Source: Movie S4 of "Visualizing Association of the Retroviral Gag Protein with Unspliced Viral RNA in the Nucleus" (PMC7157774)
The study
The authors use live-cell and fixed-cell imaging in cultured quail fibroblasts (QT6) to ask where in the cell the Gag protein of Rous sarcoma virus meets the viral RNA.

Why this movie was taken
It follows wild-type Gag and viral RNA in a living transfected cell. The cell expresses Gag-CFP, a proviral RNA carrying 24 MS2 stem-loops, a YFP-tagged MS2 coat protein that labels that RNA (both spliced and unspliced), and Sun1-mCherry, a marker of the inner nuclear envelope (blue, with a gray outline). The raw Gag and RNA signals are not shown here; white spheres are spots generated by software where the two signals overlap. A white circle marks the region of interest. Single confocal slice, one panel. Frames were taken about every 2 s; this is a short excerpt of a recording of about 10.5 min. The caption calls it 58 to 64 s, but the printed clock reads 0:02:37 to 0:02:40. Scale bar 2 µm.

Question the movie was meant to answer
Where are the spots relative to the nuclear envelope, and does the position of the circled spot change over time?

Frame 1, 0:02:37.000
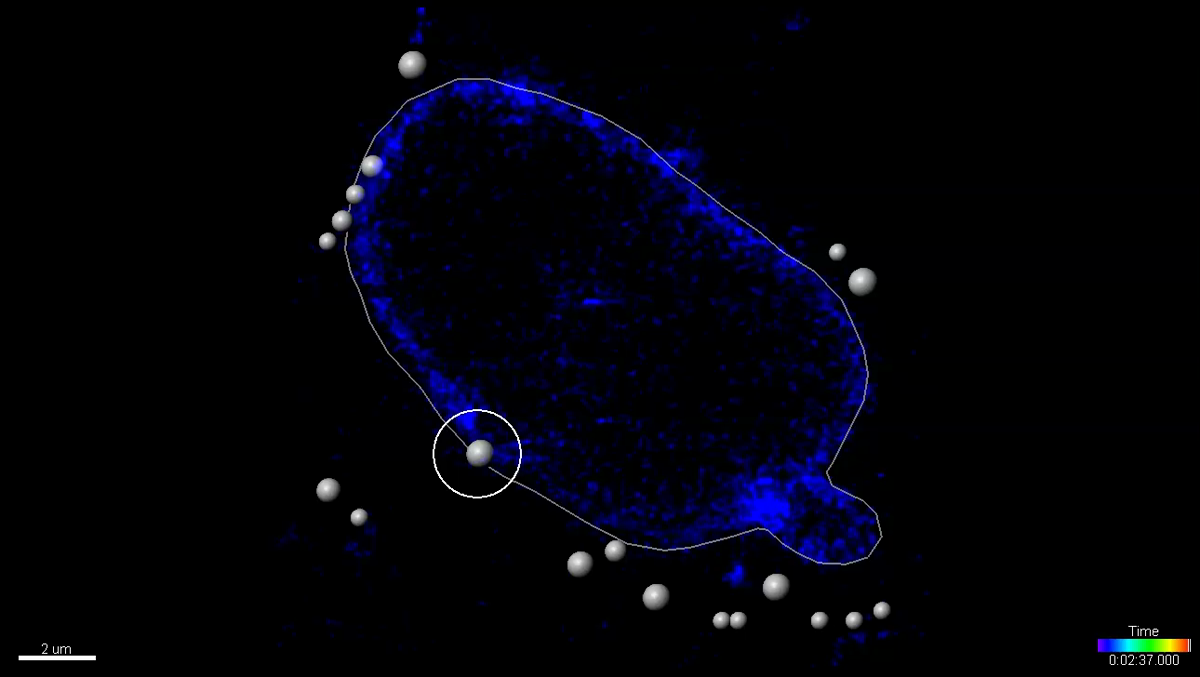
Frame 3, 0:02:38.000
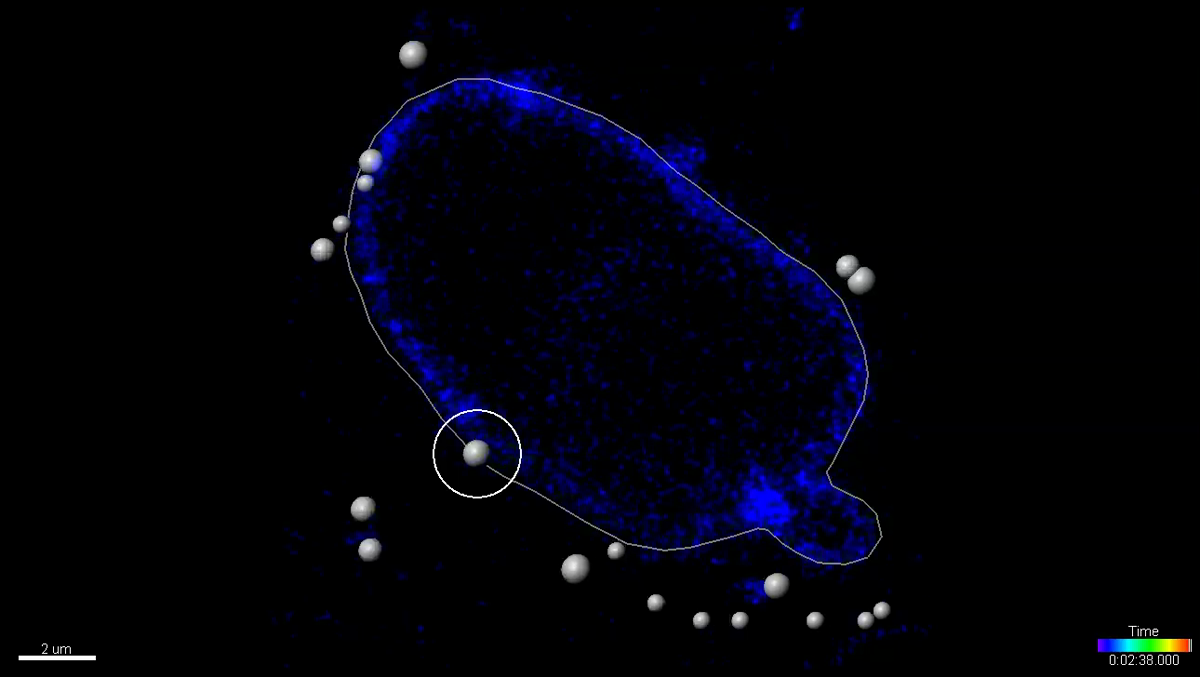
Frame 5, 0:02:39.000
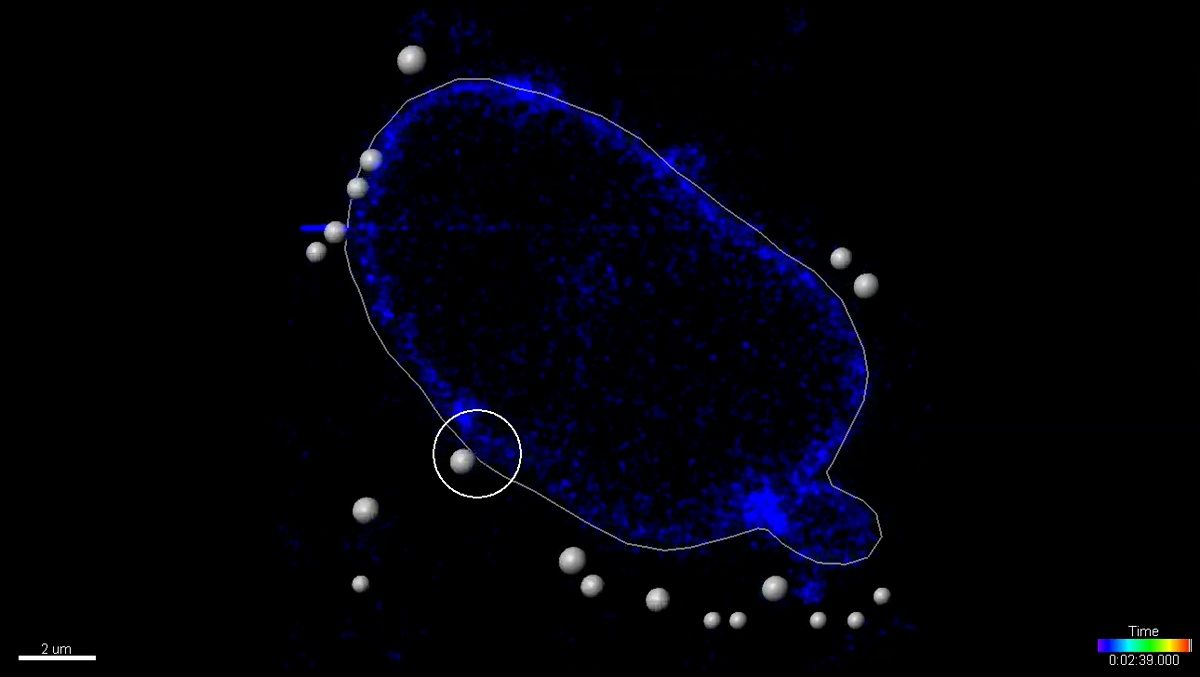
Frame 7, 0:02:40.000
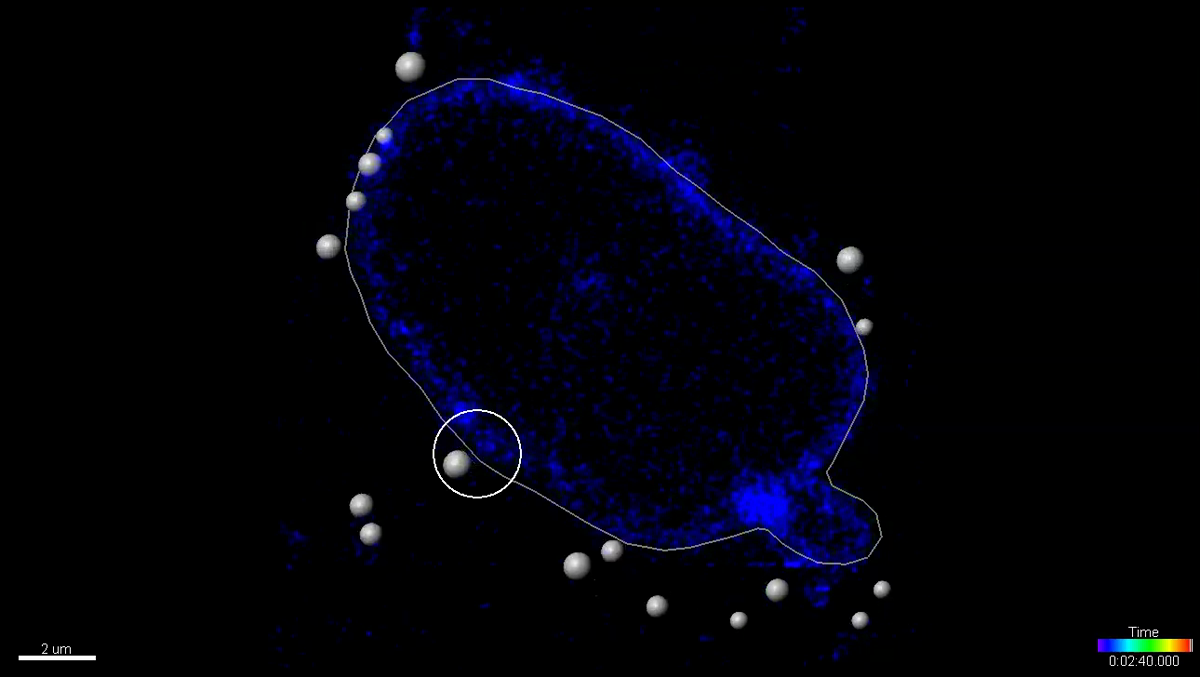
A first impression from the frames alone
A rim-resident Gag-RNA complex pauses, steps outward about 0.4 µm, then slows outside the nucleus. Frames: the overlap stays on the drawn envelope from 2:37 to 2:38. It lies outside the outline at 2:39 and slightly farther out at 2:40, while the Sun1 rim and the rest of the nuclear outline hold still. Known from other work: Gag can leave the nucleus through CRM1, and mRNPs can dock briefly before release from a pore. Inference: hold, step and slow would fit release of a joint Gag-RNA particle from a pore's cytoplasmic face, which would mean Gag met the RNA by the time it reached the envelope. The particle is never seen deep inside the nucleus and starts at the outer edge of the Sun1 band, so a cytoplasmic particle detaching from the outer face fits equally well.

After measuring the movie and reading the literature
Viral complex steps outward from the nuclear edge
In one cell, a spot where viral protein and viral RNA overlap moves about 0.4 µm outward across the line drawn around the nucleus, as the source paper already reports, but that line lies about 0.5 µm outside the stained membrane there, so this clip does not by itself show the spot leaving the nucleus.

First, what could not be tested: no movie here blocks export, labels a pore, or follows the spot in 3D, and 2 s frames cannot resolve a pore transit, reported as about 24 ms for a ribosomal particle. Cause is therefore untested; what follows is one spot in one cell.

The movement is real. The spot moves 0.09, 0.42 and 0.16 µm and goes from 0.13 µm inside to 0.48 µm outside the drawn line. The raw Gag focus in Movie S2 moves the same way, with RNA signal within 0.17 µm. Drift is at most 0.02 µm. The RNA focus is weak at the first two points and clear at the last two.

Release from a pore is not established. At the circle the Sun1 ridge peaks 0.4-0.6 µm inside the line at all four time points. The spot is thus already on the cytoplasmic side of that peak at 58 and 60 s, and the step crosses a drawn line rather than the stained membrane. Elsewhere the gap is as small as 0.1 µm, so the fault is local. A tilted envelope, patchy Sun1 or colour offset could produce part of it. 'Pause, step, slow' is four points; random steps give so dominant a step 8% of the time, and the shape appears in 1 of 3 sequences.

Evidence for exit comes from the other clips. In 3 of 3 sequences from 2 cells the spot moves outward. At 0 s in the same cell it is 0.38-0.46 µm inside the line, beside the Sun1 ridge, and drifts to the line. In the second cell it starts 0.2-0.3 µm inside and ends 0.09 µm outside (an earlier figure of mine, a check, was wrong). But in 0 of 3 does it start clearly on the nucleoplasmic side of the Sun1 peak, and all three were picked to show exit. The 6 s and 58 s positions lie 1.5-1.7 µm apart along the rim, so identity across the gap is assumed. In S1/S3 the first two images are the same.

The source paper reports this event in text and Fig. 2B, frame by frame. A 2025 paper shows another complex moving along the edge and crossing.

I put a particle already at or beyond the outer face at about 0.55, and exit at about 0.3. What remains new is a caution: measure from the Sun1 signal, not the line. Uninterrupted 3D tracking with a labelled pore, with and without blocked export, would decide.

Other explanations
(1) Exit of a joint Gag-RNA particle, including release from a pore, as the authors read it: about 0.3. For: at 0 s (S1/S3) the spot is 0.38-0.46 µm inside the line, by the Sun1 ridge (0.4-0.6), and drifts to the line; in S6/S7 it is 0.22-0.31 µm inside with the ridge at 0.1-0.5, then 0.09 outside; a further exit event was published in 2025. Against: 0 of 3 spots starts clearly inside the Sun1 peak; the same particle is not shown across 6-58 s, since registration puts the two positions 1.5-1.7 µm apart along the rim. (2) Particle above or below passing the slice at a slanted envelope: about 0.1; untested, needs 3D. (3) Chance overlap of a Gag focus with MS2-YFP haze: about 0.05; possible for the first two points, unlikely for the last two. (4) Drift and (5) sphere-fit artefact: excluded.

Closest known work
Nearest: PMC7157774, the source (opened): same cell, frames and reading; leaves only my measurements of step size and of the gap between line and Sun1 as new. PMC12421996 (opened): stable QT6 line, a Gag-USvRNA complex moves to and fro along the nuclear edge several times and crosses the rim at 372 s, staying within 0.25 µm; same kind of event, longer track, different labels. PMC7696413 (opened): HIV-1 Gag with unspliced RNA at transcription sites, cites the RSV crossing. PMC8551241 (opened): pre-60S export about 24 ms, about a third of attempts succeed; different cargo. PMC9537521 (opened): direction of mRNA passage through pores; no Gag. What is left as new is a caution about the drawn line, not a biological result.

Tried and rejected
Drift and sphere-fit artefact rejected. Docking inferred from the pause: not supported over Brownian steps (p about 0.07-0.08). My first report used line distances for S6/S7 of -0.05 to +0.10 µm; these caught bright pixels of the focus itself, and the filled-outline method replaces them: 0.29, 0.22, 0.31 inside, then 0.09 outside. This goes against my earlier statement that the S6/S7 spot sits at the line. The S1 outline fit in a check was loose (5 px); a check gives 0.46, 0.21, 0.03 µm inside. The Sun1 gap is not the same all round (0.1-0.5 µm), so I no longer call the line too wide in general. In S6 a bright Sun1 mass near the circle makes the local ridge unreliable (0.1-0.5). Script errors in checks were redone in checks.

